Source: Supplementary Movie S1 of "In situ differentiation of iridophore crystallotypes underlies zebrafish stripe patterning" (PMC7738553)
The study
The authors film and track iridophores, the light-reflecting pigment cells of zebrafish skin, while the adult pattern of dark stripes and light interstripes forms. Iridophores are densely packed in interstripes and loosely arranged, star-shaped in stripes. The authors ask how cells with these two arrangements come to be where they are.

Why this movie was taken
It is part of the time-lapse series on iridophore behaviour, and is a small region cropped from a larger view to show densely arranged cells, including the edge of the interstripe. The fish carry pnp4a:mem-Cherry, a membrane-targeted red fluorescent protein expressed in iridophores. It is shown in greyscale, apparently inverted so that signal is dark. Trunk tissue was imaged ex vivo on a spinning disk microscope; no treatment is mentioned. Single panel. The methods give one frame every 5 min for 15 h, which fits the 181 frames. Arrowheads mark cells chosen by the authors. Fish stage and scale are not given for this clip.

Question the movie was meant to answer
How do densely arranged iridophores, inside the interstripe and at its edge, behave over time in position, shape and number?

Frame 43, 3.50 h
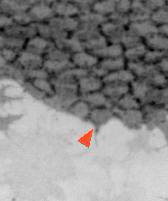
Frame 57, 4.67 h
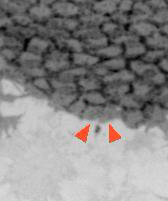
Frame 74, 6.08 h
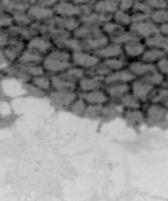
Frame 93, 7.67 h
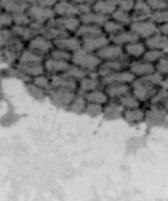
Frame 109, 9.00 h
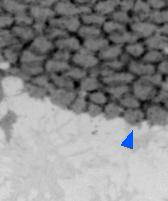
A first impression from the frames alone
Edge iridophores pull in and round up, divide along the boundary, and both daughters stay in the sheet. Seen: the first marked cell shortens a long stripe-directed process (about 3.0-3.5 h) and becomes a lens. By 4.08 h a border runs from the sheet side to the free margin. The second marked cell follows a similar path at about 9.5-10.1 h. Both daughter pairs lie side by side along the boundary, and neither daughter is handed to the stripe. The two clear interior divisions described in the notes are also roughly parallel to the boundary. Inference: division here widens the edge row rather than seeding the stripe, and orientation may follow cell elongation or tissue tension. With only two edge cases, the orientation could be chance.

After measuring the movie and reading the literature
Edge iridophores divide and stay in the interstripe
Two of two marked reflective cells at the border of a light stripe divide roughly along the border and no daughter is seen to leave the light stripe during the film, which the source paper already reports for 160 border divisions with measured angles.

Dense iridophores form the sheet of the light interstripe. The question is whether edge cells hand daughters to the dark stripe. The first reader saw two edge cells round up, divide along the border and keep all daughters.

What fails comes first. Cell 1 does not withdraw its process at 3.0-3.5 h. The tip is still in place at frame 43, and the process shortens mainly after the division; a strand is in line with the new border at frames 49-52. Cell 2 has no long process to withdraw. Its daughters start nearly along the margin but lie obliquely by about frame 150, after sending a point towards the stripe, and their outlines blur from about frame 163. The margin moves back about 7 px, more than the interior's shift of about 2 px, so division does not push the sheet outward here. I could not confirm the interior divisions.

What holds: 2 of 2 marked cells divide. Cell 1's two daughters stay side by side in the sheet for 11 h. Cell 2's two are followed for about 3 h, and none is seen to leave in the remaining time. That is 0 of 4 daughters seen leaving, with 2 of 4 certain to the last frame.

Movies S2-S5 gave no dense-edge division I could identify, with coarse sampling of S2. Marked stripe cells divided mainly up-down or obliquely in three movies and side by side in one.

The paper already makes the finding. It counts 981 interstripe divisions, 160 at edges, with daughters remaining, and an anterior-posterior bias. Supplementary Fig. 1a shows these same two cells, and Supplementary Fig. 2b plots edge, non-edge and stripe angles. Fig. 2b follows photoconverted interstripe cells for 7 days and finds stripe cells without their label. Another group describes delamination at this edge.

The cause of orientation is untested here. The authors link it to growth. Parent shape fits one of two cells. Fly boundary tension acts the other way.

Not mentioned in what I read: the strand of cell 1, and a bead that breaks from it at frames 81-86 and remains to the end. This is 1 of 2 cells, partly masked, and kept-protrusion mitosis is known elsewhere. It is a side note.

Verdict: a sound core with a timing error and an overstated second case, already published in the source paper.

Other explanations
1. Orientation follows the parent's long axis: 1 of 2 fits (cell 1, a lens along the margin); cell 2 was nearly round. Not separable from AP growth because margin and AP axis nearly coincide; about 0.35 as proximate cause.
2. Boundary tension: in fly embryos it orients boundary divisions perpendicular to the boundary, opposite to cell 1; not measured here; about 0.1.
3. Chance alignment: two cases, one of them becoming oblique, cannot exclude it from this movie. The paper's larger sample makes it unlikely: edge and stripe angles differ, P<0.0001; about 0.05.
4. Daughters leave later: not excluded by 3-11 h here. Against: none seen in over 300 h and the 7-day photoconversion. For: PMC4446668 describes delamination at this edge. About 0.1.
5. Not a division of cell 2 but a neighbour's outline coming into focus, or later decay: rounding, cleft and two outlines follow in order, and the authors mark the same event; about 0.05. For cell 1 under 0.02.

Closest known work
Nearest: PMC7738553, the source (opened): same cells, same claim, 160 edge divisions. Nothing of the finding as written is left as new; only the strand and bead of 1 cell are not described in what I read.
PMC4446668 (opened passages): same edge, opposite behaviour, dense iridophores delaminating.
PMC4853480 (opened passages): iridophore clones spread dorsoventrally; no division angles in the passages read.
PMC7619237 (opened passages): elongated endothelial and neural crest cells keep protrusions through mitosis; nearest to the kept strand. It differs: iridophore body rounds.
PMC6302072 (opened passages): boundary tension, perpendicular divisions in fly.
PMC4764569 (opened passages): vesicle-bearing projections of xanthophore-lineage cells.
PMC11473597 (not opened, abstract): migrasomes on retraction fibres, a possible kind for the bead.

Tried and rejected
Process withdrawn at 3.0-3.5 h: rejected. Margin pushed outward by division: not supported. Precise angle from border fitting: too noisy, so by-eye positions on a gridded montage were added. Dense-edge division in S2: none identified with coarse sampling. S4 yellow pair near the interstripe: daughters not clear enough to use. My earlier statements that all four daughters were certain to frame 181 and that nothing tests fate over days were too strong and are corrected. Intensity drift: sheet mean 76 to 86, background nearly flat. Tip tracking after frame 80 sometimes failed at the bead gap.

